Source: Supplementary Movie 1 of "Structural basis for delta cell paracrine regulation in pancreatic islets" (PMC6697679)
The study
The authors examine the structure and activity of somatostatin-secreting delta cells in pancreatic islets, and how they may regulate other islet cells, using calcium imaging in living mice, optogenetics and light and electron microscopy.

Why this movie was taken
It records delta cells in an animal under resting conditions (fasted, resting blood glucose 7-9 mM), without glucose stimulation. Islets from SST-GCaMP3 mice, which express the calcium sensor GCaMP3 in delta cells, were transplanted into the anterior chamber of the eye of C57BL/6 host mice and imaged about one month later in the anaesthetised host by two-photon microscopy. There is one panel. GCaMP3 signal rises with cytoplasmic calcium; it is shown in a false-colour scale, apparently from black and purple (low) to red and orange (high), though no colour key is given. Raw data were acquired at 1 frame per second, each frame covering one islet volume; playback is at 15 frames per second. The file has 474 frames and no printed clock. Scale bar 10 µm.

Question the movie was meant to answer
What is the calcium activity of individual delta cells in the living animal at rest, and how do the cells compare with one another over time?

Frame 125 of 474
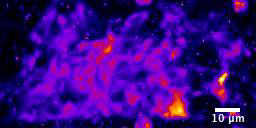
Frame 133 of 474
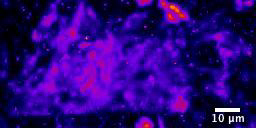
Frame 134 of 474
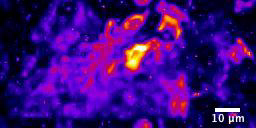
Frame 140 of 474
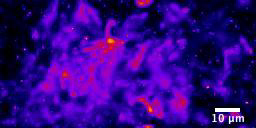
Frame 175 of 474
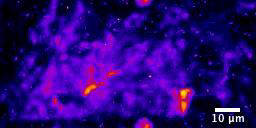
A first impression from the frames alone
A fixed boundary on one continuous-looking strand separates two calcium territories that do not invade each other. At rest (e.g. frames 28, 41, 195, 203) the body, strand and foot look like one continuous dim structure. Bursts at frames 136, 190 and 352 fill the body and the upper strand and stop about midway down. Bursts at 125, 298 and, more weakly, 338 fill the foot and the strand's lower tip and stop at about the same level from below. In the sampled frames no burst crosses in full. The simplest inference is two delta cells meeting tip to tip without effective electrical or calcium coupling. The alternative is one cell with a boundary that calcium does not cross. Either would matter for how delta networks are wired, because it shows close apposition without co-firing. The notes mention independent compartments but not that the boundary repeats at the same level from both sides.

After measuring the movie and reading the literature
Two neighbouring delta cell territories usually fire separately
In one resting mouse islet, what looks like a single dim strand lights up from its two ends mostly at different times, most likely because two somatostatin cells meet or overlap there in the flattened picture; the source paper already says such cells are uncoordinated at rest.

The question that would matter most, whether two touching delta cells lack coupling, cannot be answered here: the movie gives no depth, no cell outline and no test of coupling. What can be checked is where and when the calcium signal rises on one strand in one islet.

Delta cells have thin arms, and in a flattened view two cells can look like one. Over 474 frames the body and upper strand rise together (r = 0.74), the lower strand and foot rise together (0.81), and the halves hardly do (0.27). The correlation falls to one minimum at y = 72, found again in both halves of the movie. Of four clear upper events, three leave the foot below threshold. Of eight lower events, seven leave the upper strand below threshold, one of them only just; the eighth merges with the upper burst at 190. Upper edges mostly fall at y 72-76 and lower edges at y 67-73. Drift is below half a pixel, and the compression grid does not explain the step.

Some measurements go against a strict boundary. After the upper burst at 352-353 the foot brightens at 354, with the shape of its own bursts (match 0.89, above the 99th percentile). Frame 192, after the burst at 190, is a weaker case (0.77). If both count, two of four upper bursts coincide with lower firing within 2 s, chance 0.029, or 0.062 at 3 s; if neither counts there is no excess. So weak coupling, a shared drive or chance all remain open. Edges are 5-8 px wide, so an overlap of about 5 px is not resolved from blur.

The best reading is at least two delta cells that meet or overlap in projection, about 80% likely. The foot comes out as a unit with its own arms. One cell with separate compartments is the main rival, because the paper shows process spikes independent of the soma and single delta cells with several arms (Fig 2f).

The main content is already in print. The authors call delta cells uncoordinated at rest, citing this movie, plot mostly low basal correlations, though some control islets show correlated pairs, and show delta cells meeting by processes. Separate firing of neighbours is common here and in Movie 2, and zebrafish delta cells are less coupled than beta cells. What is left is one mapped example.

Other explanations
1. One cell with a calcium barrier or independent compartments (about 14%). For: the paper reports process spikes independent of the soma in 5 cells (Fig 3); frame 414 lights lower strand 68 against foot 22; foot follows upper at 354. Against: the foot is a body-like unit with several arms. Fig 2f shows one delta cell can itself have several arms, so shape alone does not decide.

2. Display or compression artefact (about 3%). The file has an 8-px block grid and y=72 is a block line. Against: edges scatter from y 67 to 76; row change at 71/72 (22.2) is like its neighbours and below 63/64 (32.2); the correlation windows lie 6 px or more apart.

3. Motion or volume-timing artefact (about 3%). Against: drift below 0.5 px, same level in both halves.

Within the favoured reading, true contact with weak or no coupling and mere overlap in depth cannot be separated.

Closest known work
PMC6697679 (source; opened), the nearest: same movie; uncoordinated firing at rest, delta-delta process contacts in fixed tissue, independent process spikes. Left as new: one mapped pair of territories with a fixed zone seen from both sides. That is an example, not a new principle.

PMC9007585 (opened, keyword passages): living zebrafish; coupling is less prominent among delta than beta cells, higher in delta cells with neural coupling. Differs: species, no contact map.

PMC5767697 (opened, keyword passages): delta cells coupled to beta cells by gap junctions. Differs: heterotypic.

PMC13423930 (opened, keyword passages): summarises that some delta cells have few or no Cx36 junctions with beta cells and depolarise independently. The primary paper PMC12478151 was not available.

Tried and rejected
Drift: below 0.5 px. Duplicate frames: none. Codec block line as cause: not pinned to it. A few bursts driving the step: survives removal of frames 125-127 and 352-355. Strict mutual exclusion: rejected (1 of 4 upper events followed by foot; 187-192 mixed; 69 borderline). My own earlier claim of a measured 2 um overlap: withdrawn, since edge widths of 5-8 px match it. Upper-to-lower propagation: undecided; chance 0.029 or 0.062 if 354 and 192 count, 0.37 to 1.0 if they do not. Rarity of the boundary: rejected; 23% of bright pairs 7-10 um apart in this movie and 47% of pairs 7-9 um apart in Movie 2 have r below 0.2, though pairs were not sorted by cell.

